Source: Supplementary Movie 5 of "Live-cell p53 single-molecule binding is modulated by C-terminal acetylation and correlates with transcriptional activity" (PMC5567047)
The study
The authors track individual molecules of the tumour suppressor p53 in living human cells, with and without DNA damage, to study how it interacts with chromatin, and they also measure transcription of its target genes.

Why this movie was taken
It is one of a set comparing wild-type p53 with a mutant unable to bind specific DNA sites, each in basal conditions and after irradiation. This one shows wild-type HaloTag-p53 stably expressed in H1299 lung carcinoma cells, which lack their own p53, 2 hours after 10 Gy ionizing radiation (gamma rays). A very low dose of fluorescent HaloTag ligand (TMR) labels only a few p53 molecules, shown in grey. Inclined 561 nm illumination, 5 ms laser exposures, 25 frames per second, displayed in real time. Single panel; the printed clock runs from 0.00 to 12.00 s. The cyan outline is not explained in the caption. No scale bar; the camera pixel was 145 nm, but the movie may be enlarged.

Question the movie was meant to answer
How do individual p53 molecules behave in an irradiated cell, how mobile are they, and how long does each remain visible in one place?

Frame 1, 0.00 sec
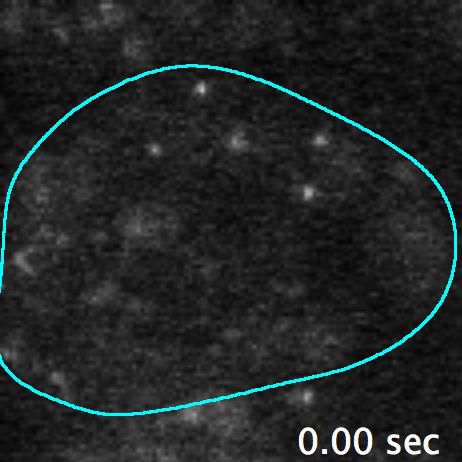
P53 is a transcription factor that works mainly as a tetramer, searching the nucleus by diffusion and touching chromatin until it finds response elements in genes such as p21 and MDM2. In unstressed cells, MDM2 normally keeps p53 scarce. After double-strand breaks, ATM and Chk2 signalling modifies and stabilises it, and its targets are induced. This H1299 cell has only the introduced HaloTag-p53 and, two hours after 10 Gy, should be well into that response, although no damage or transcription is visible here.

The outline probably marks the nucleus. Within it, about five compact spots stand out, mostly in one half, each probably a single TMR-labelled p53 or a tetramer with one labelled subunit. Most p53 is unlabelled, so dark areas are not necessarily empty of p53. A freely diffusing protein can move a few hundred nanometres in 5 ms, so the sharp spots are probably slow or chromatin-bound molecules in focus, while the hazier patches could be fast or out-of-focus p53, or background. Signals outside the outline may be cytoplasmic p53 or nonspecific dye.

One frame cannot establish binding. The test is which molecules hold their place over successive 40 ms frames, and for how long, remembering that bleaching also ends a spot.

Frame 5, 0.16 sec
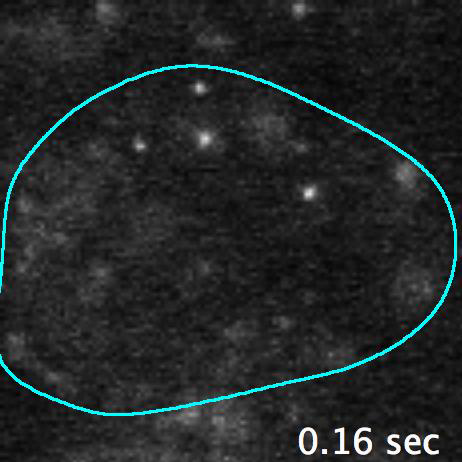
P53 is sorting into molecules that stay put and molecules that keep moving. Two of the original spots, one near the upper nuclear edge and one in the upper right interior, hold their places in all five frames, including the gaps between exposures. Free p53 would be expected to diffuse away within 160 ms, so both are probably held on chromatin. That is still too short to tell a response element from a brief nonspecific contact.

A third molecule, at upper left, shifts back and forth within a small area, perhaps alternating between brief contacts and local diffusion. The central spot seems to travel leftward, blurs at 0.12 s and is sharp again at 0.16 s, which fits p53 leaving and re-entering focus, though a second molecule could have replaced it. The upper right original cannot be followed, and others come and go along the left side, probably diffusing through the thin focal plane. So sharpness in one 5 ms exposure was weaker evidence of binding than I suggested.

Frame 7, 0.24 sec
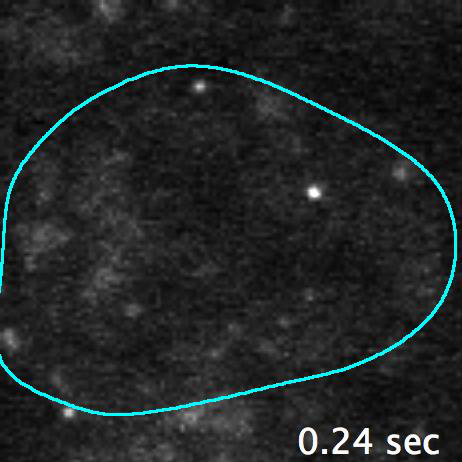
P53 is separating further by residence time, as two weakly held molecules leave while the two steady ones remain. The upper-left and central molecules both dim and shift at 0.20 s and are gone by 0.24 s. A single TMR usually bleaches in one step without moving, so they more likely came off chromatin, or were never firmly held, and diffused out of focus, although bleaching cannot be excluded.

The molecule at the upper nuclear edge and the brighter one in the right interior have now lasted 0.24 s. The brighter one roughly doubles in brightness between 0.12 and 0.20 s without becoming sharper, so a change of focus explains it poorly. A second labelled p53, perhaps another subunit of a tetramer, may have joined the site, or a dark dye may have recovered. It also creeps slightly sideways, probably riding on locally moving chromatin. Neither has lasted long enough to identify specific binding.

Between these two, a hazy patch gives way to a sharp spot at 0.20 s and then haze again. This supports the idea that some haze is p53 above or below focus, pausing in the plane for under 80 ms, if it is one molecule.

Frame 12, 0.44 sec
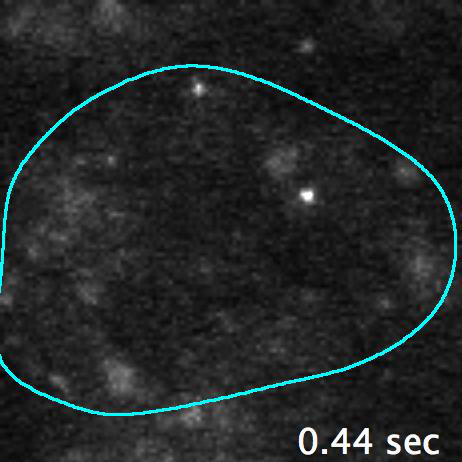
P53 continues to split into held and mobile molecules. The one at the upper nuclear edge has now stayed for 0.44 s. So has the bright one in the right interior, whose small sideways drift reverses at 0.32 s: it returns past its starting point in one 40 ms step, then jitters about there, as expected if it is tethered to locally moving chromatin. Specific binding remains unproven. A dimmer, blurrier molecule near the right nuclear edge also keeps its place throughout, so some haze may be p53 bound slightly out of focus rather than mobile, as I had leaned towards.

Just above the bright molecule, p53 appears as a smear at 0.32 s, gathers into a compact head with a tail at 0.36 s, is compact at 0.40 s, then spreads again. If this is one molecule, it diffused in, slowed for under about 100 ms and moved on, probably sampling chromatin without finding a stable site. A lower-left spot is sharp only at 0.28 and 0.32 s, another short visit.

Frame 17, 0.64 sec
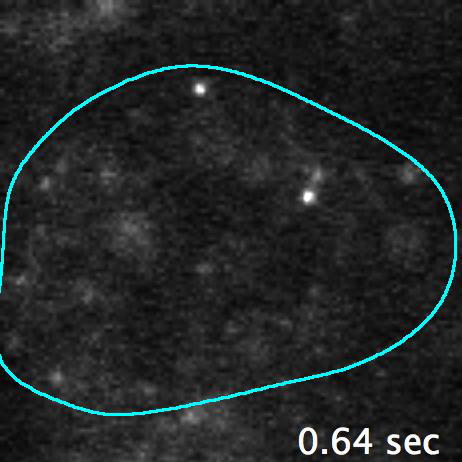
P53's held population looks larger than I had counted. The two bright molecules have now held their places for 0.64 s. The one at the nuclear edge brightens by about half between 0.52 and 0.56 s, without relocating or becoming sharper. A shift in focus would normally change its sharpness, so a second TMR-labelled p53, perhaps in the same tetramer, may have joined it, or a dark dye may have recovered. The dimmer molecule near the right edge also persists. Two more faint spots, one near the lower-left edge and one at the centre, stay put in all six frames. They are probably p53 bound a little off focus, though fixed autofluorescence or nonspecific dye could look the same.

Free p53 is exchanging around them. The haze above the bright interior molecule broadens and fades by 0.52 s. A compact spot appears there at 0.60 s, and by 0.64 s only a fainter, elongated signal remains, right beside the bright molecule. If this is one molecule, it paused for under about 80 ms and diffused on, although their closeness does not show that the two interact. Lower-left haze comes and goes just as quickly.

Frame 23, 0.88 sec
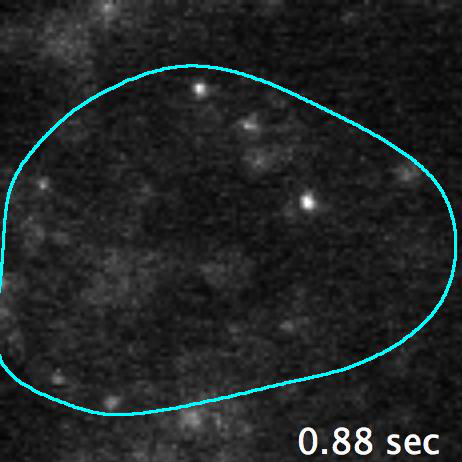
P53's long-lived contacts hold while the mobile molecules turn over. The two bright molecules have now stayed for 0.88 s. The interior one dims briefly at 0.76 s and wobbles by a fraction of its own width between frames, clearly more than the edge molecule, as expected of p53 tethered to moving chromatin in the interior. Fainter signals near the upper-left nuclear edge and in the lower right interior stay close to their places, so more p53 may be held slightly off focus.

The elongated signal beside the bright interior molecule is gone by 0.68 s, while that molecule is unaffected, so the two were probably passing independently. A broad haze at left spreads and shifts downward, fitting p53 diffusing out of focus. At 0.88 s, a compact spot appears between the bright pair, and another sharpens near the lower edge where haze was seen at 0.84 s; neither has lasted long enough to call bound.

The faint central spot keeps its position while haze comes and goes around it. One fixed signal and separate mobile or defocused p53 nearby would explain that mixture of spot and haze.

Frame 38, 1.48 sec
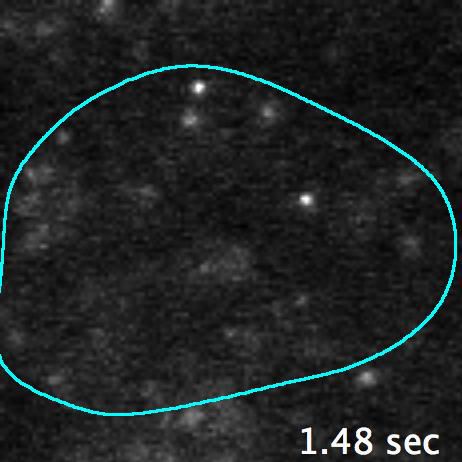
The two best-held p53 molecules have now stayed on their sites for 1.48 s. Other work summarised in a review found p53 residence times of about 0.33 s for short contacts and 3.5 s for target sites [PMC7037437], so stable, possibly specific binding is becoming more plausible, though residence time alone cannot prove it. The interior molecule loses about a third of its brightness in one frame at 1.36 s, without broadening, and partly recovers in place. At least one dye therefore survived; blinking of one of two labels is as likely as a small depth change.

Elsewhere, p53 keeps exchanging. The compact molecule between the pair is gone by 0.96 s, and the lower-edge spot has vanished too, so both were brief visits or passages through focus. Two new compact spots lie in the upper nucleus at 1.48 s, probably fresh arrivals. Between these extremes, a left-interior signal recurs at one place from 1.08 to 1.36 s, then becomes hard to see, fitting a contact of at least about 0.3 s or repeated visits.

The faint lower-left spot persists. The upper-left one shifts and blurs but can still be followed within a small area near the border, so it is better described as loosely confined than as fixed.

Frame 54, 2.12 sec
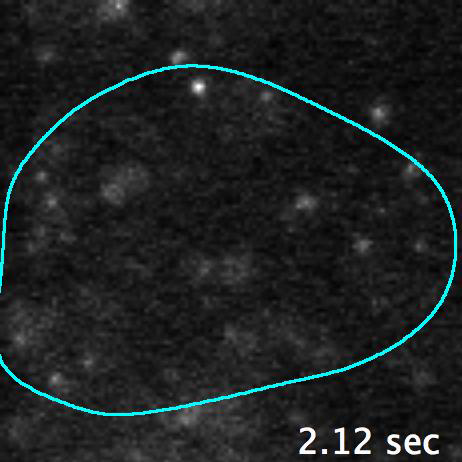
One of the two best-held p53 molecules now appears less firmly held, while the other does not change. The molecule at the upper nuclear edge has stayed sharp in place for 2.12 s. The interior one stays compact until 1.92 s, drops to about 60% of its recent brightness at 1.96 s while still sharp, stretches into a smear at 2.00 s, and is dim and broad at 2.12 s, still near its original site. The drop before the blur could be the loss of one of two dyes. The smear that follows needs movement or a change of depth: p53 may be loosening its contact and hopping locally, or the chromatin may be carrying it. Its release is not established.

The two upper arrivals are gone by 1.60 s, so they were brief visits. A haze in the lower right interior at 1.68 s is compact at 1.72 s and gone by 1.92 s, probably p53 diffusing through focus. By contrast, the faint right-edge and lower-left spots persist, consistent with slightly defocused bound p53 or fixed background.

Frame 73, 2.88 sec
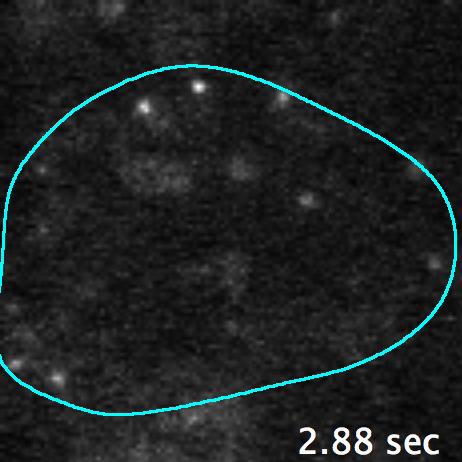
P53's firm contacts survive, including the one I suspected was loosening. The interior molecule is compact again by 2.36 s at its original site and is still there at 2.88 s, so it had not been released, though it now stays at half its early brightness or less. At 2.24 s a second spot lies right beside it, so passing neighbours also complicate this site. The nuclear-edge molecule has now held for 2.88 s.

Two p53 molecules have arrived either side of it. A bright one to its left, present by 2.64 s, remains to 2.88 s but shifts much more than the edge molecule. A dimmer one to its right, close to the border from about 2.04 s, also shifts from frame to frame. Both may be hopping between weak contacts, though replacement between frames is possible. A faint molecule near the right edge creeps along the nuclear border, arguing against fixed background there.

The left-interior haze tightens at 2.36 to 2.48 s, recurs as a compact core with a halo at 2.76 s, then spreads again, probably p53 moving through focus. The lower-left spot does not move.

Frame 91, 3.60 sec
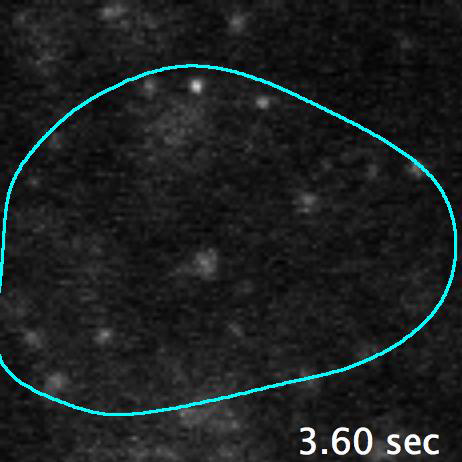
P53 shows a middle class of behaviour here, between firm binding and free diffusion. The bright molecule left of the nuclear-edge one wanders and dims, ending faint and closer to the border by 3.60 s. It is probably making repeated weak contacts, or riding mobile chromatin out of focus; simple bleaching would not move it. On the other side of the edge molecule, a p53 signal creeps inward from the border, then keeps nearly the same place from 3.24 s, smearing only at 3.36 s. If it is one molecule, it may have become more tightly held.

At the centre, a much brighter but broader signal appears by 3.28 s over the faint spot already there and remains to 3.60 s. This suggests a new p53 contact of at least about 0.3 s, out of focus, at or near an older fixed signal. The broad upper-left haze disperses by 3.12 s and later re-forms nearby, fitting mobile or defocused p53.

The nuclear-edge molecule has now held for 3.60 s, as has the interior one, though the latter is often blurred. A right-edge spot is lost after 3.00 s, by release, defocus or bleaching.

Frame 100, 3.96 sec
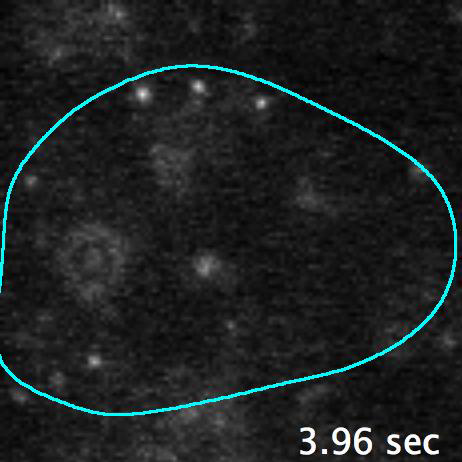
P53 binding near the upper nuclear border gains support here. The wandering molecule left of the edge one was faint at 3.60 s. It brightens by 3.72 s, stays broad through 3.84 s and is compact at 3.92 and 3.96 s. If it is one molecule, it had not bleached; it probably came back into focus and may have found a firmer contact. The molecule on the other side has kept its place since 3.24 s, and the central one since 3.28 s, so both contacts now reach about 0.7 s. The long-held edge and interior molecules reach 3.96 s, the interior one smeared again.

The left-interior haze becomes a ring around a central spot, the pattern expected of a molecule far from focus, not p53 encircling a nuclear body. It lingers nearby from 3.68 s, shifting up and back, so I leaned too far toward rapid transit: it may be slow or loosely held p53 at another depth. Near the lower right border, p53 appears only from 3.68 to 3.80 s, a brief visit.

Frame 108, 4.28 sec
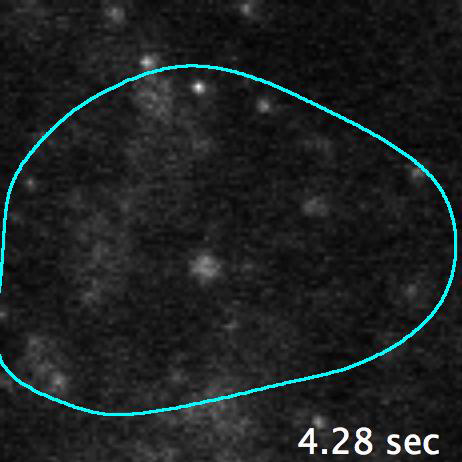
P53's contacts diverge near the upper nuclear border. The wandering molecule left of the long-held edge one, compact since 3.92 s and bright at 4.00 s, becomes broad haze by 4.08 s and stays broad to 4.28 s. I suggested it might have found a firmer contact, but that lasted only about 0.1 s. If the haze is the same molecule, it was not bleached; it probably let go, or moved with chromatin, into another focal depth. A compact spot appears just outside the outline at 4.28 s, but nothing shows it came from this molecule, so this is not evidence of nuclear export.

The edge molecule has now held for 4.28 s, its neighbour to the right for about 1.04 s and the central one for about 1.0 s, so these sites keep p53 while a nearby contact fails. The interior molecule remains faint and blurred, making its continued binding less certain. The left-interior ring broadens into haze, fitting p53 changing depth. A compact lower-left signal is lost after 4.00 s, by release, defocus or bleaching.

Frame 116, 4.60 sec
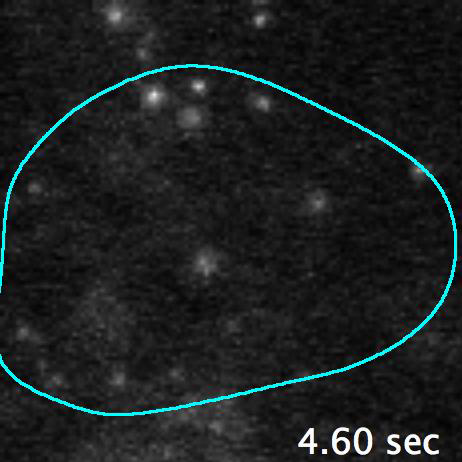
P53 can stay near a site while changing depth, so I was too quick to say that the wandering molecule left of the edge one had probably let go. Its haze keeps nearly the same place through 4.56 s, then sharpens into a bright spot at 4.60 s. If this is one molecule, it was probably loosely held or carried by chromatin, since free p53 would be unlikely to linger there; a new arrival is possible. The spot outside the outline coexists with this haze, further weakening any suggestion of export.

A second p53 haze, below the edge molecule, tightens into a disc at 4.60 s, probably approaching focus.

The edge molecule has now held for 4.60 s, its right neighbour for about 1.36 s and the central one for about 1.3 s. The interior molecule becomes more compact, favouring continued binding. A visitor appears by 4.32 s, sits beside it from 4.40 to 4.48 s and is gone by 4.56 s, without displacing it: probably a short contact nearby.

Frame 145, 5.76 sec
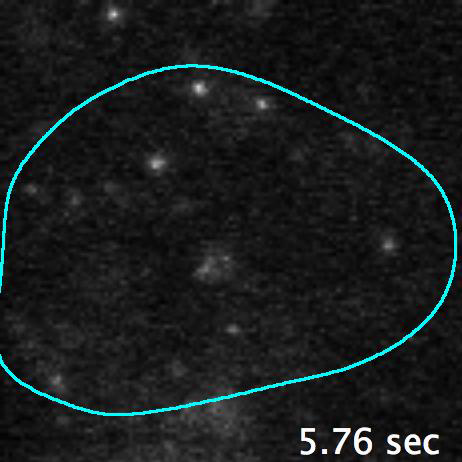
P53 is leaving several of its long-held sites. The interior molecule is smeared at its site at 4.80 s, a fainter patch displaced downward at 4.84 s, and unseen at 4.88 s. A nearby p53 then shows as a blur at 4.92 s, is compact at 4.96 s and moves further down at 5.00 s. If this is one molecule, it came off after at least 4.80 s and diffused away; a new arrival is possible because of the gap.

At the upper right border, the faint molecule followed since the start drifts slowly outward and vanishes between 5.08 and 5.12 s, after about 5 s. The wandering molecule is still visible at 5.08 s and gone by 5.16 s, after about 2.5 s. Bleaching could have ended either.

The edge molecule reaches 5.76 s. Its right neighbour, now about 2.5 s at its settled site, fades and then sharpens in place, probably p53 on chromatin shifting in depth. The central one reaches 2.4 s but breaks into a broad, displaced patch at 5.76 s. In the upper-left interior, p53 appears near 5.08 to 5.20 s and again from 5.60 s, bright by 5.72 s, more like successive visits than one steady contact.

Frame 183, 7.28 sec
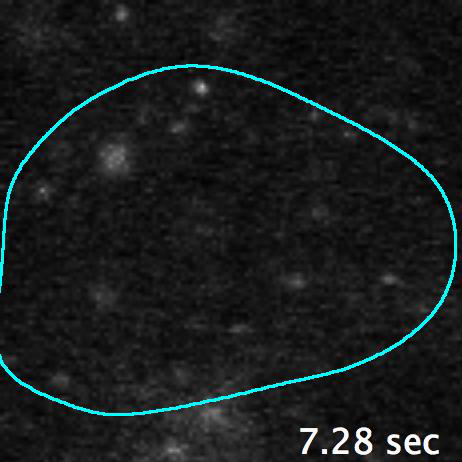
P53 keeps its firmest contact while two intermediate ones end. The nuclear-edge molecule has now held its site for 7.28 s, the strongest case yet for stable attachment, though that duration does not show that it sits on a response element. Its right neighbour is lost by 6.12 s, after about 2.8 s at its settled site and about 4 s near that stretch of border. It disappears in place within a frame or two, so bleaching is as likely as release.

The bright central p53 spreads sideways from 5.76 s and is a ring by 6.00 s, fitting release into another depth after about 2.5 s. The faint spot then seen there matches the fixed signal present before the bright molecule arrived, and it fades after about 6.5 s.

The bright upper-left p53 is gone by 6.00 s, so it made only brief or loose contact. A faint p53 near the left border, followed since about 0.7 s, still shifts within its small area. Along the right border, p53 moves repeatedly, fitting weak contacts or successive molecules. Below the edge molecule, haze becomes a string and then a displaced spot, probably mobile p53. A bright disc at upper left appears between 7.16 and 7.20 s, probably a new p53 out of focus.

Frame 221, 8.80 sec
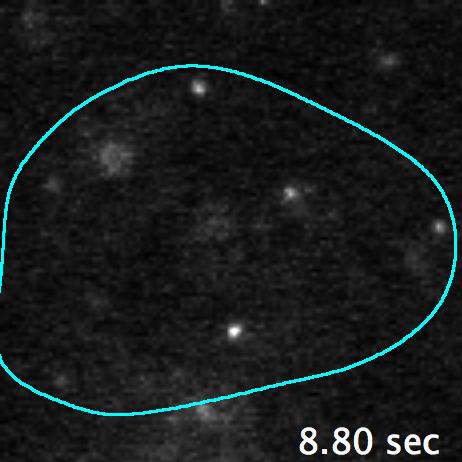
P53 is held at more sites than the sharp spots alone suggested. The nuclear-edge molecule reaches 8.80 s, still sharp. The upper-left disc has kept its place for about 1.6 s since 7.20 s, so it is probably p53 bound well out of focus, since free p53 would not linger there. In the lower interior, a faint fixed signal has marked one site since the start; at 8.64 s a much brighter p53 appears over it within one frame and stays compact, probably a new molecule binding at or near that site.

Other contacts are shorter. In the lower right interior, p53 keeps a small area from about 7.1 s, is brightest near 7.84 s and is lost from it by 7.96 s, by bleaching or release. The faint p53 long confined near the left border slides outward at about 7.4 s, sits against the border until about 8.2 s, then smears inward and is lost. If it is one molecule, it was loosely confined for over 7 s. A right-border p53, present by 8.00 s, sharpens in place to 8.80 s. A broad central signal at 8.56 s is gone by 8.80 s, and a new compact spot lies in the upper interior, too recent to classify.

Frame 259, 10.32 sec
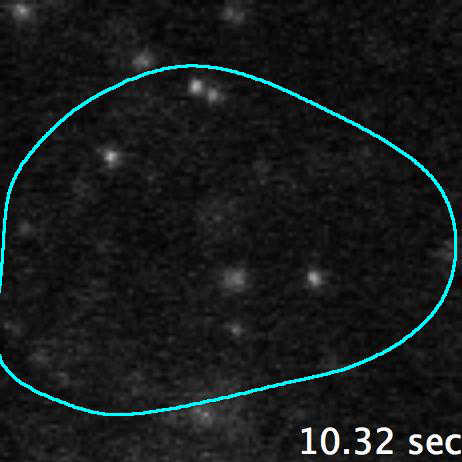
P53 bound away from the focal plane gains support. The upper-left disc keeps its place, tightens from 9.56 s and is a compact spot by 10.08 s, still so at 10.32 s. It was probably one molecule held on chromatin for about 3 s while its depth changed, rather than free p53, although loosely confined p53 could do the same. A second faint disc, above the centre, also persists, probably another defocused p53.

The bright lower-interior p53 ends after about 1.1 s: its light collapses between 9.72 and 9.76 s. The dim compact spot left behind has nearly the position and brightness of the faint signal present before it arrived, so one whole molecule probably bleached or left, rather than one dye of two.

The nuclear-edge molecule reaches 10.32 s. Other p53 comes close: two spots lie below it at 9.56 s, and from 10.04 s one sits beside it, blurring and sharpening, for about 0.3 s so far. The right-border molecule leaves its site by 9.04 s, and signals there keep shifting, fitting weak contacts or successive molecules. The recent upper-interior spot blurs and is gone by 9.32 s. In the lower interior, one p53 recurs within a small area from about 10.0 s, and a second is too recent to classify.

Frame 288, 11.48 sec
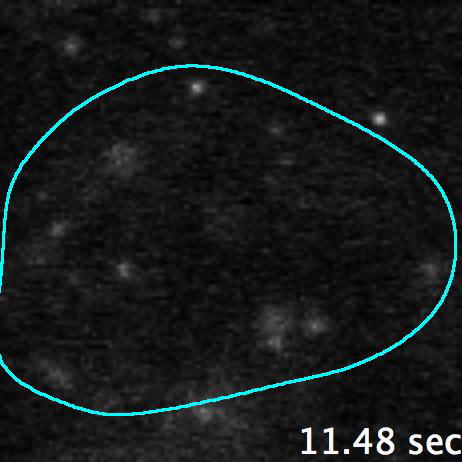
P53 again shows firm holding beside repeated short contacts. The nuclear-edge molecule reaches 11.48 s at its site, somewhat dimmer at times. The p53 beside it stays until about 10.40 s, then steps away at 10.44 and 10.48 s and is a blur by 10.56 s. If it is one molecule, this is release after a contact of about 0.4 s, since bleaching would not move it, and the edge molecule is unaffected.

The upper-left p53 broadens by 10.60 s, is compact and bright at 11.28 s, and is a broad haze at 11.48 s, all in nearly the same place. That fits about 4 s on chromatin that shifts in depth, or loose confinement.

In the lower right interior, p53 keeps rearranging. Two or three spots shift between views, fitting hopping between weak sites or successive arrivals; only one keeps its place, from 10.96 to 11.48 s. The dim fixed spot in the lower interior fades out by about 10.8 s. A lower-left p53 stays within a small area from 10.52 to 11.28 s, then smears, perhaps loosening. A sharp upper-interior spot at 10.88 s is gone by 10.96 s, another brief visit. The bright spot at the upper right border is too new to classify.

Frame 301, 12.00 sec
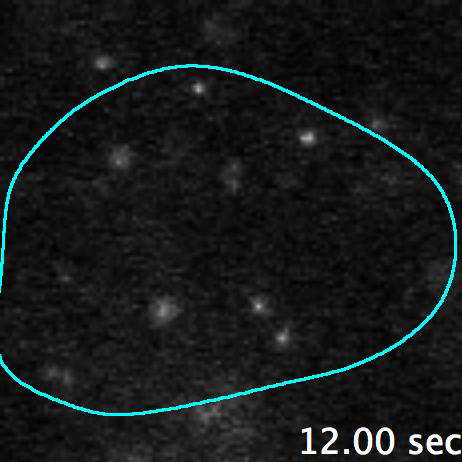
By the end of the movie, p53 is still mostly making short contacts, with one exceptional hold. The nuclear-edge molecule has kept its place for all 12.00 s, a minimum residence because neither its arrival nor its loss was seen. It also moved between frames less than half as far as the interior molecule did while that one was bright, and it has dimmed gradually, with no single-step loss to mark one dye bleaching. p53 on constrained peripheral chromatin could behave this way, but so could stuck dye or a fixed particle carrying several dyes.

In the lower right interior, one p53 holds its site through 11.76 s, about 0.8 s, and is gone by 11.84 s, by release, defocus or bleaching; nearby signals then rearrange into two new spots. Left-interior p53 spreads into haze, then recurs lower as spot, disc and spot, fitting slow diffusion through depth or successive molecules. In the upper right interior, p53 brightens from 11.64 s but creeps inward, probably a loose contact. The upper-left signal vanishes at 11.76 s and returns nearly in place, fitting confinement, blinking or rebinding.

This cell alone cannot show whether irradiation lengthened these contacts.

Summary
P53 works mainly as a tetramer that searches the nucleus by diffusion and repeatedly touches chromatin. After damage, kinase signalling is known to stabilise and modify it, but this movie shows neither damage nor transcription. Sparse labelling reveals a few p53 molecules, and their behaviour forms a continuum.

Many appear for less than about 0.3 s, then smear, blur or vanish, probably as brief contacts or passages through focus. Others hold or recur locally for seconds. The right-interior molecule stayed at least 4.80 s, then apparently moved off. A faint one at the upper right border lasted about 5.1 s. Near the upper border, one molecule held a site about 2.8 s from 3.24 s; a bright central one stayed about 2.5 s from 3.28 s, and a bright lower-interior one about 1.1 s from 8.64 s. A loosely confined signal near the left border could be followed for over 7 s. An upper-left signal recurred from 7.20 to 12.00 s while its focus changed. One molecule at the nuclear edge kept its place for all 12.00 s. Several faint fixed signals also lasted many seconds and may be defocused p53 or background.

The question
Partly answered. Individual p53 molecules range from mobile to apparently chromatin-bound. Most visits are brief, several last about 1 to 5 s, and one lasts at least 12.00 s. Published p53 residence times of about 0.33 s for short contacts and 3.5 s for target sites [PMC7037437] fall in the same range.

The paper's companion movies give a first comparison. With the same automatic linking, 17 nuclear tracks here lasted 1 s or more, against 5 in the unirradiated wild-type cell and 4 and 2 in the unirradiated and irradiated cells with the binding mutant, from similar numbers of tracks (311 to 327 lasting two frames or more). That agrees with the larger bound fraction of p53 reported after 10 Gy [PMC10575952], but it is one cell each, with different backgrounds, and it includes faint fixed signals and split tracks.

I give no diffusion coefficient. The fastest p53 is probably missed or blurred, successive molecules can be mistaken for one, and bleaching and defocus can shorten apparent stays. Specific binding and any effect of irradiation require many cells.

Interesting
The 12 s edge molecule far outlasts most others. It could be p53 on an unusually stable site, perhaps in peripheral chromatin, or stuck dye. It moves between frames less than half as far as the bright interior molecule, and the unirradiated mutant cell also has a fixed spot, near its nuclear border, lasting about 8.3 s, so long immobility does not require specific DNA binding. I am confident it is immobile, but not that it is specifically bound. Slow time-lapse imaging, dye-only controls and a lamina label would test this.

The upper-left p53 broadens, sharpens and, after vanishing at 11.76 s, returns nearly in place. This could be chromatin moving in depth, local confinement, blinking or rebinding. Confinement seems likely; rebinding is speculative. Three-dimensional tracking with a chromatin-locus or histone label, plus a dye with known blinking, could separate these.

Two held molecules change brightness in steps without changing sharpness. The interior one roughly doubled by 0.20 s and dropped at 1.36 and 1.96 s; the edge one rose by about half at 0.56 s. Two labelled subunits of one tetramer, a second p53 at the same site, or blinking could explain this. My confidence is low. Step-counting of bleaching, two-colour labelling and a tetramerisation mutant would test it.

